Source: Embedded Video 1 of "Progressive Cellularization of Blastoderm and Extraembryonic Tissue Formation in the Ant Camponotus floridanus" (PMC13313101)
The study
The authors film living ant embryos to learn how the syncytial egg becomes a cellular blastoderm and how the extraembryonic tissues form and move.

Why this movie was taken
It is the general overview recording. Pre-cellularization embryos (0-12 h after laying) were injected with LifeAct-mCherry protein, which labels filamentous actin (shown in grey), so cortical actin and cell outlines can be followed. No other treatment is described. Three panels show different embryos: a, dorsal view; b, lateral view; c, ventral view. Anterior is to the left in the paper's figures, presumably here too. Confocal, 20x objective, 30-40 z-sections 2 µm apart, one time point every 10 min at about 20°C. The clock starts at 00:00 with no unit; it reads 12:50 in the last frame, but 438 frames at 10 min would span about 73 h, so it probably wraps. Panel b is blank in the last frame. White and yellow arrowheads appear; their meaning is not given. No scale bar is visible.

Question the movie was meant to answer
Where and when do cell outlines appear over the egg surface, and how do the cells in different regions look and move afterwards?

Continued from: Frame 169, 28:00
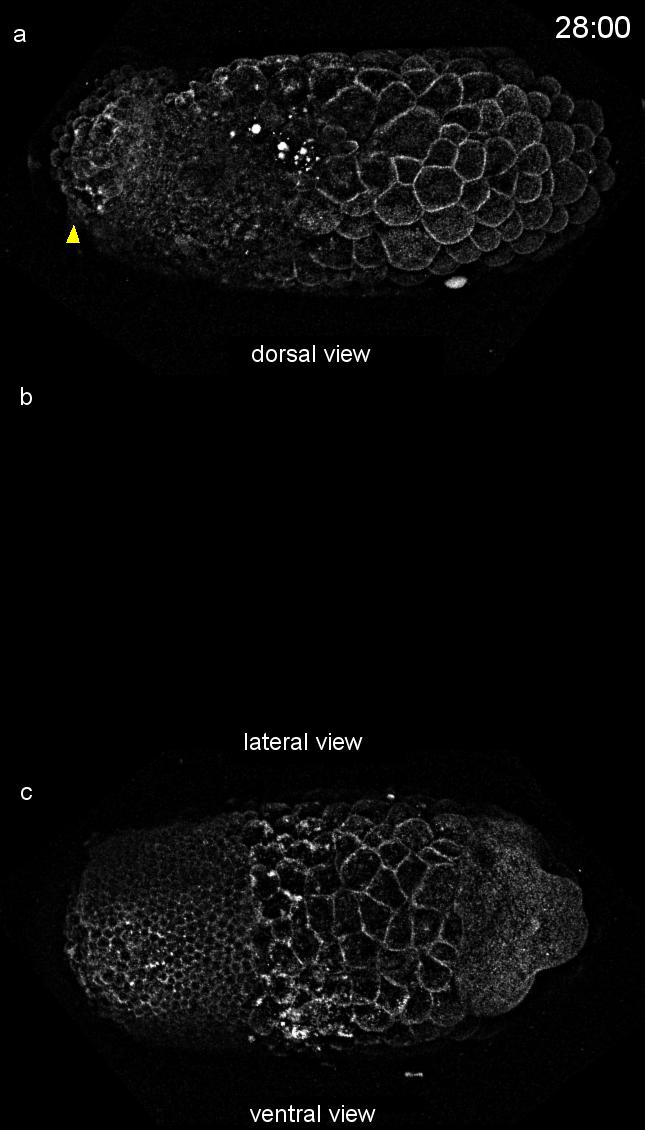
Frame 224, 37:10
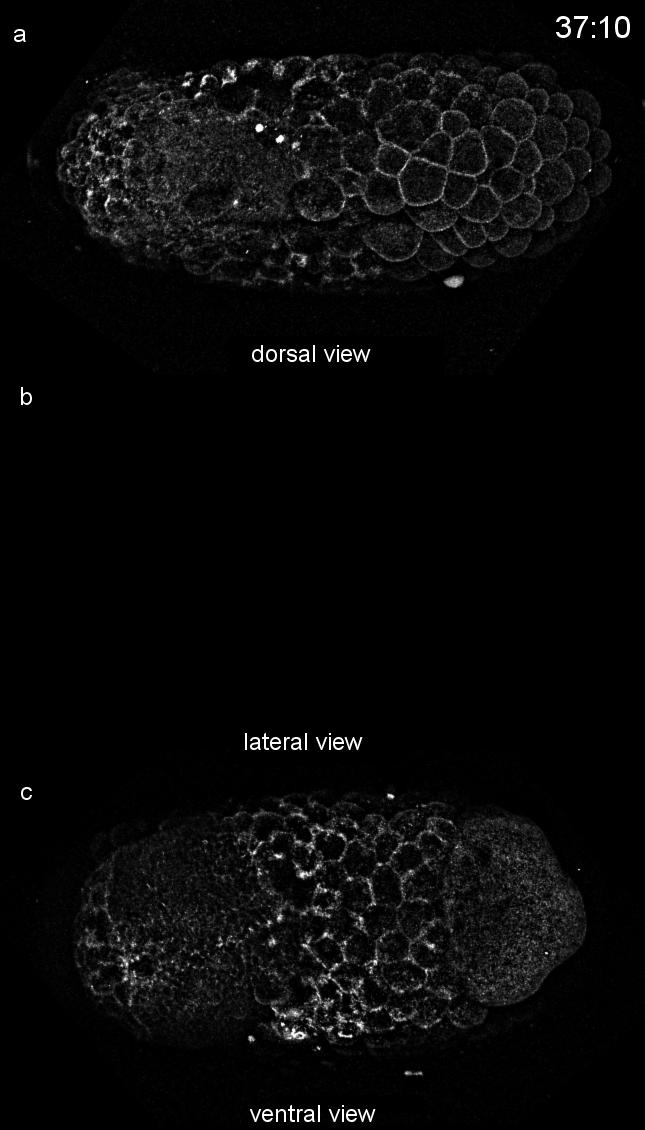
The anterior tissues are being rearranged, as an extraembryonic sheet, probably serosa, starts to spread from the anterior pole over the embryonic primordium. In the ventral embryo, the larger, rounder pole cells become a field of bold outlines whose posterior edge creeps back over the honeycomb; the yellow arrowhead marks it from about 30:20. The authors' highlighted recording of this embryo marks the same pole cells since 09:50, so the large outlines at 37:10 are not new cells. LifeAct foci brighten just ahead of that edge until about 31:00, perhaps reflecting apical contraction of primordial cells, and the honeycomb then fades into fine grain. Mid-egg signal remains strong, so bleaching alone is unlikely.

In the dorsal embryo, the fine-textured zone lengthens from the anterior pole toward mid-egg and by about 35:40 has sharp edges against flanking mid-egg cells. Rounded, actin-rich cells persist at the pole, which strengthens the 28:00 idea of tissue moving onto the dorsal side; the fine zone's identity is unmarked.

The clumpy, broken outlines spread posteriorly through the ventral mid-egg cells, which round up, suggesting lost border tension. The posterior giant-cell lobe broadens and smooths, so its bulge was temporary. The posterior dorsal mesh persists.

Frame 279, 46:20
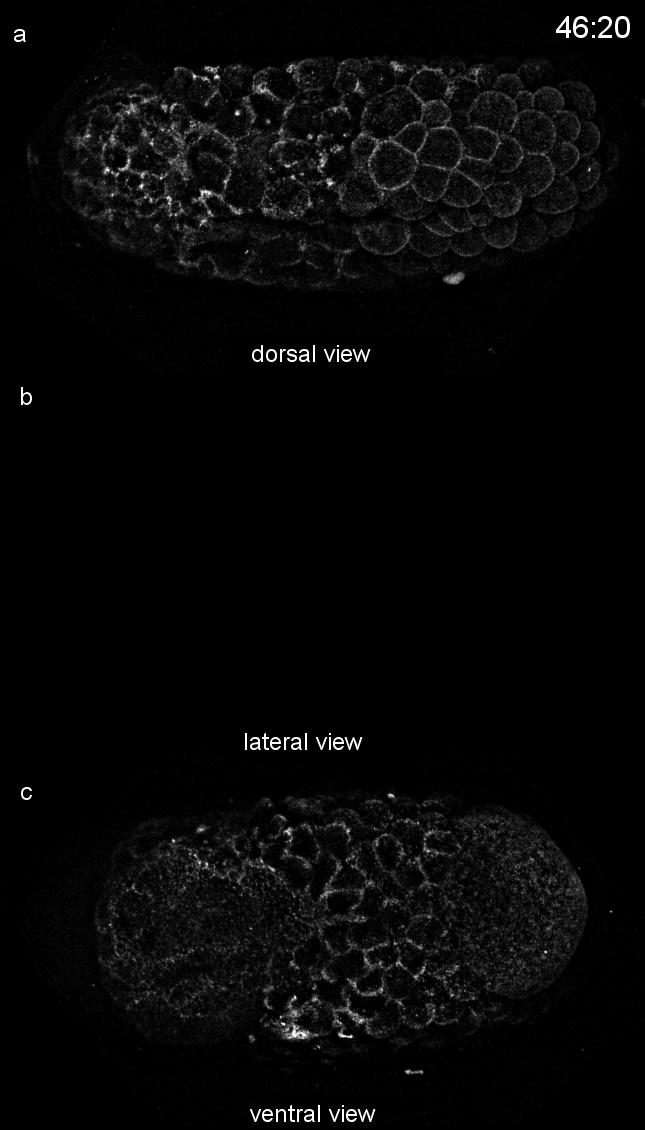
The sheet from the anterior pole, probably serosa, spreads over much of the anterior-ventral primordium, while the primordium condenses and starts to push posteriorly. In the ventral embryo, the bold outlines advance slowly until about 40:50 and then faster, and the authors' highlighting puts the edge close to the mid-egg cells by 46:20, an advance of roughly a fifth of the egg's length since 37:10. The outlines fade by about 43:20, probably because the cells flatten as they spread, not because they leave. Fine honeycomb seen from 40:10 is primordium still ahead of that edge.

Seen through or beyond the sheet, the primordium becomes a rounded field whose posterior edge bows into the mid-egg cells and narrows to a midline tip. LifeAct concentrates along one flank of that edge from 41:40, perhaps as a compressed border, and faint lengthwise lines inside may be early folds. The mid-egg cells regain thinner, more continuous outlines, which weakens damage as the cause of their clumps.

In the dorsal embryo, the pole cells form a polygonal mesh by 41:40. The mid-egg cells behind and beside the fine zone converge over it; it shrinks to a strip by 44:50 and is nearly gone by 46:20. Covering by those cells is likely, although the zone could be sinking.

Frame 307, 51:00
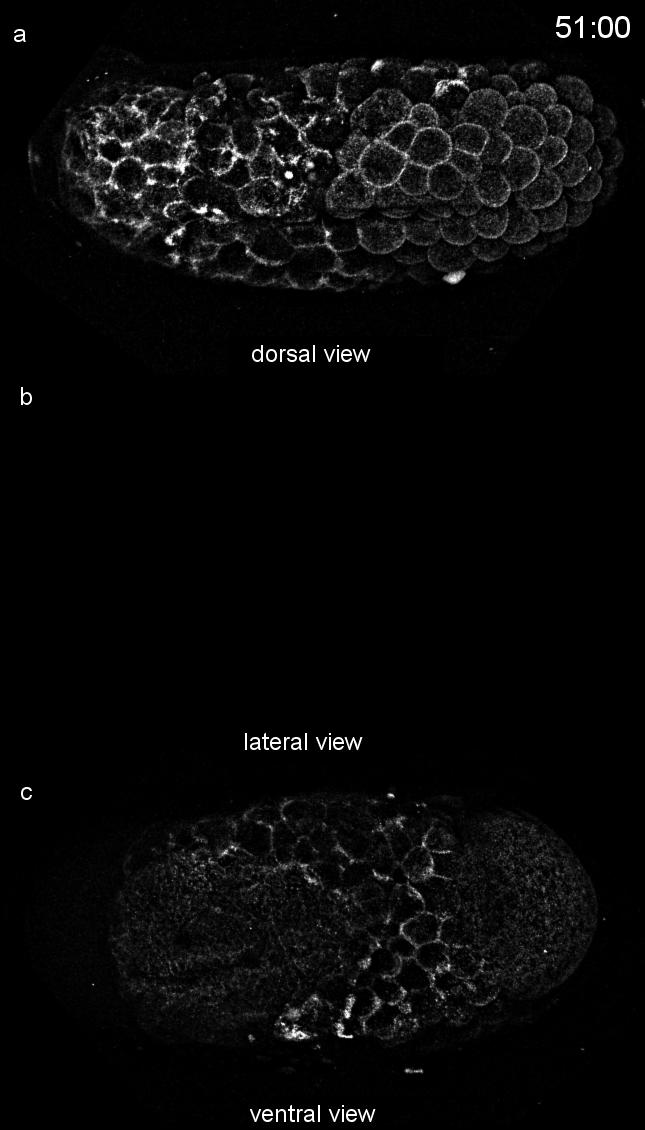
The serosa-like sheet passes from the primordium onto the mid-egg cells, while the primordium beneath it probably lengthens. In the ventral embryo, the sheet itself is now too thin to recognise from its cells, but the authors' highlighting follows its edge as a slanting line across the mid-egg cells, advancing about a quarter of the egg's length between 47:10 and 51:00. Cells behind the line keep recognisable outlines, so they are covered, not removed.

The primordium's narrow midline tip broadens into a rounded front by about 49:30, and the fine field reaches slightly farther back, beyond what a small posterior shift of the whole embryo explains. Faint lengthwise lines persist inside it, so early folding remains possible. Mid-egg cells are left as a narrower band before the giant-cell territory and along one flank; they are not obviously smaller, so they are probably displaced sideways.

In the dorsal embryo, the anterior mesh and the mid-egg cells meet by about 48:40, and the last trace of the fine strip disappears. The anterior outlines become larger and more continuous, as expected of a spreading extraembryonic sheet. The mid-egg cells still abut the posterior cells at a clear edge. The sudden final brightening is probably a gain or focus change, since the posterior cells brighten too.

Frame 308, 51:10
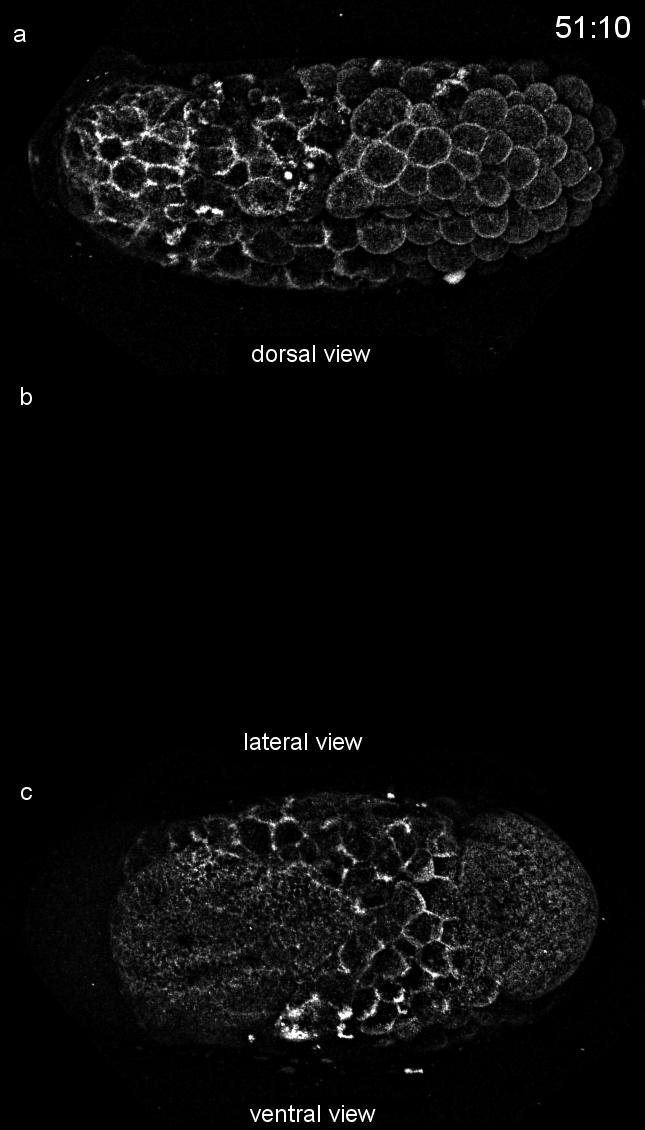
The tissues keep their arrangement over these 10 minutes, so nothing here shows a new step in elongation. In the ventral embryo, LifeAct brightens together in the fine field, the mid-egg borders and the giant-cell territory. A focus or gain change is therefore more likely than all three tissues recruiting actin at once.

The clearer signal does refine the layout. Actin-lined mid-egg cells border the fine field along a slanting edge, consistent with a tissue boundary, and lengthwise lines inside the field persist. The front of the probable serosa is a different line, which the authors place farther back, running obliquely over the mid-egg cells. Large outlines stay readable on both sides of it, so the sheet must be thin, and its passage does not erase the cells below. Large outlines also appear beside the field's posterior front, where 51:00 showed mostly grain, so the broad front at 51:00 may overstate the primordium's advance.

In the dorsal embryo, the anterior mesh keeps its place, the mid-egg and posterior cells keep their boundary, and the fine strip stays closed.

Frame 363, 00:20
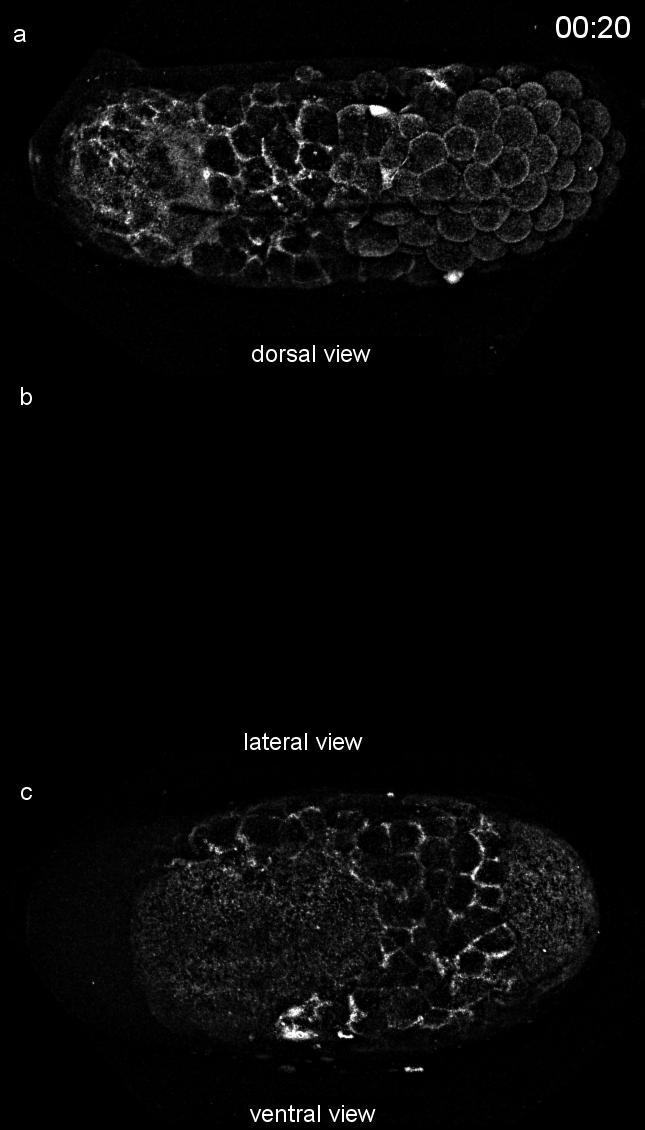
The leading edge of the probable serosa sweeps over the posterior giant-cell territory of the ventral embryo. LifeAct first gathers as a band on the giant-cell side of its border with the mid-egg cells from about 51:30, before the sheet's edge arrives. By about 53:30 the edge, followed from the anterior pole in the authors' highlighting, meets this band, and the two sharpen into one cable by 54:10. The cable reaches the pole by 57:20 and is out of view by 58:50. A finely grained cover occupies the ground behind it, while mid-egg cells shift posteriorly. In Tribolium, a tensed actomyosin cable lines the closing serosal window [PMC7645651], so active constriction is plausible here. The early band suggests that giant-cell cortex also contributes, by contracting or gripping the edge; the giant cells' fate is unseen.

In the dorsal embryo, a clumped edge of the anterior mesh inches posteriorly from 51:30 to 53:00, marked by the yellow arrowhead. The mesh breaks up from about 54:10, and a fine-textured zone appears behind it from about 55:00 and widens against the mid-egg cells, either advancing or newly exposed. By 00:20, bright actin stretches lie where the mid-egg cells meet the posterior domes, perhaps the sheet's edge there. The clock has wrapped after 59:50.

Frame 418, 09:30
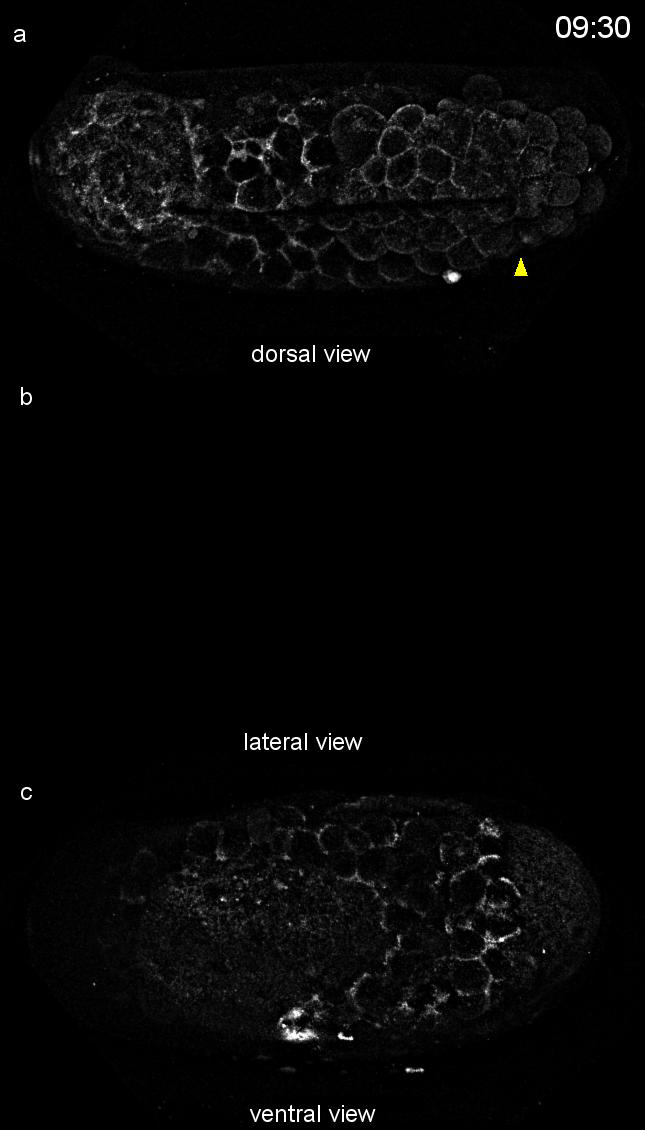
A thin sheet, probably the serosa, is spreading over the posterior cells of the dorsal embryo. A faint transverse front moves from mid-egg toward the posterior pole. Tracked by the yellow arrowhead, it covers about a fifth of the egg's length between 01:50 and 09:30. Ahead of it, cells remain rounded domes; behind it, many outlines stay recognisable but look flatter and grainier, as expected if a thin layer presses on them. This makes covering likelier than withdrawal, and modestly favours the same reading of the ventral sweep. Flattening of the domes themselves cannot be excluded. The posterior pole is not yet covered, so the 18:40 "continuous cover" was not the final outer layer.

Anteriorly, the fine dorsal zone narrows by 05:00 and is lost by 08:00 as coarser-textured tissue reaches the mid-egg cells at a nearly stationary edge. Its advance has therefore not continued.

The ventral primordium holds its posterior limit while its signal fades, possibly from bleaching; the border cells remodel their actin but advance little.

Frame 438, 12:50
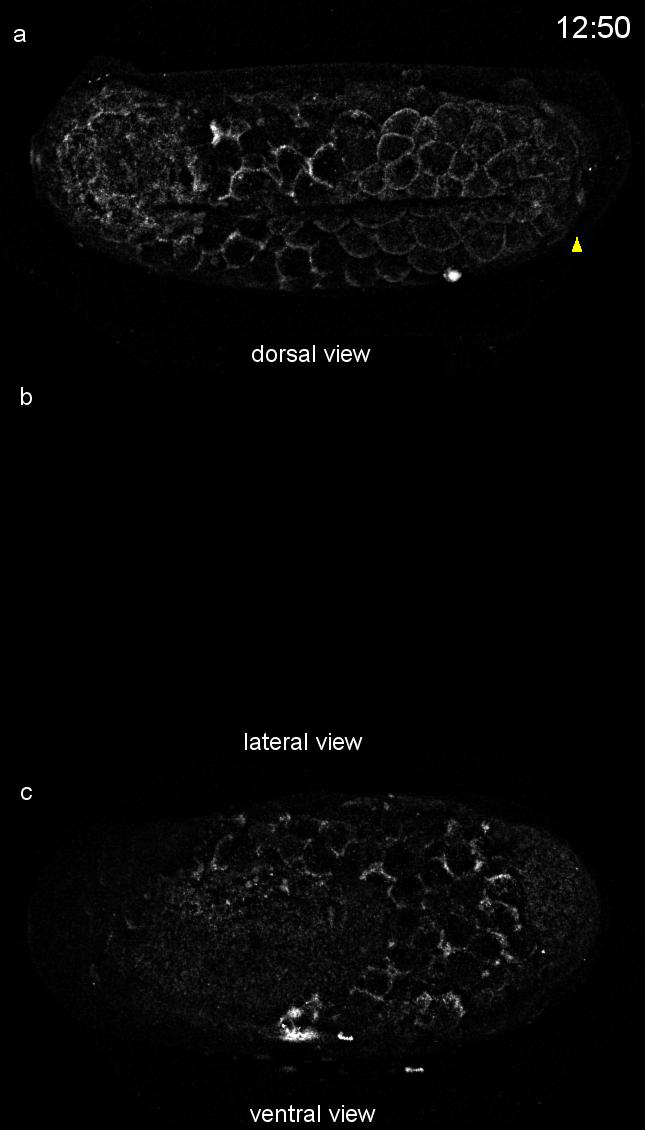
The thin sheet, probably the serosa, nearly completes its cover over the dorsal embryo's posterior cells. Its front, followed by the yellow arrowhead, advances about another tenth of the egg's length, so its pace is roughly unchanged, and LifeAct marks stretches of its edge from about 11:10. The last domes bulging at the pole at 09:30 disappear as the front arrives, leaving a smooth contour set back from the faint eggshell outline. Cells behind the front keep recognisable outlines, so they are probably being pressed inward under a taut layer. This strengthens covering over independent flattening. An actin purse-string could close the sheet, but continued spreading could also drive it, and final sealing at the pole is not visible.

The coarse anterior tissue stays put, while actin along its edge with the mid-egg cells gathers into clumps, suggesting local contraction without advance. The ventral primordium and finely grained posterior cap hold their limits; mid-egg borders there become more broken, although dimming signal may contribute.

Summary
The ant egg turns a shared cytoplasm into cells of regionally different size, which then rearrange and become covered by a spreading sheet. LifeAct shows a nearly uniform cortex at 00:00. Actin domes and a transient mesh follow anteriorly at 00:50–02:10, then smaller domes, probably reflecting syncytial nuclear cycles. Lasting outlines appear in the anterior-ventral region from about 03:20, at mid-egg by 06:00 and in a posterior belt of giant cells by 10:30. By 18:40 cells cover most of the surface, except that anterior-dorsal territories remain separate.

By 23:20 the small anterior-ventral cells, probably the embryonic primordium, form a honeycomb; their field later condenses and appears to lengthen slightly. Larger anterior-pole cells, probably serosa, spread over it from about 30:20, cross the ventral mid-egg cells by about 51:50, and sweep the posterior pole behind an actin cable by 58:50. Dorsally, mid-egg cells converge over a fine-textured zone (41:40–49:40). After the clock wraps, the sheet's front crosses the dorsal posterior cells, nearly reaching the pole by 12:50 (about 72:50 elapsed).

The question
The movie answers this largely. The mapping of outlines is clear: 04:40 shows an anterior-ventral mesh, mid-egg polygons, posterior domes and a grainy belt, and 18:50 shows the later mosaic in the dorsal and ventral embryos. Outlines start at several sites, and the belt is last. Later behaviour also differs by region: anterior-pole cells spread as a thin sheet, anterior-ventral cells pack tightly, mid-egg cells remodel irregular borders and close dorsally, posterior dorsal cells stay domed until the sheet passes (51:00 and 12:50), and anterior-dorsal patches fade.

The continuity of the sheet is hard to see here; it rests partly on the authors' highlighting of the same ventral embryo in a companion movie. Basal closure and tissue identity are not shown by LifeAct itself, although another companion labels anterior-dorsal cells amnion. The lateral embryo is lost at 18:50.

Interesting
1. Regions pass through dome and mesh states at different times (02:20–04:40), in several patches. Nuclear cycles may be locally controlled or follow nuclear density. I am fairly sure of the staggering, less of its cause. Live nuclear and actin imaging would test it.

2. The last zone to cellularize forms a few giant cells (08:10–12:10), and its ventral border gathers actin (from 51:30) before the sheet's edge arrives. Sparse nuclei or bacteriocyte fate could explain their size, and their cortex may help pull the edge. The size and the early actin are clear; fate and pulling are guesses. DNA staining, Blochmannia and germ-plasm in situ hybridization, and laser cuts on the giant-cell side would test them.

3. The sheet closes obliquely: its ventral edge is past mid-egg by about 49:50, while a comparable dorsal position is reached near 00:50, about eleven hours later. Ventrally the edge gains a strong cable; dorsally it stays faint and slower, but the rates differ less than twofold. One serosal sheet with a ventral lead would explain both. The comparison is between two embryos, so my confidence in the size of the lag is moderate. Imaging both sides of one embryo with a membrane marker would test it.

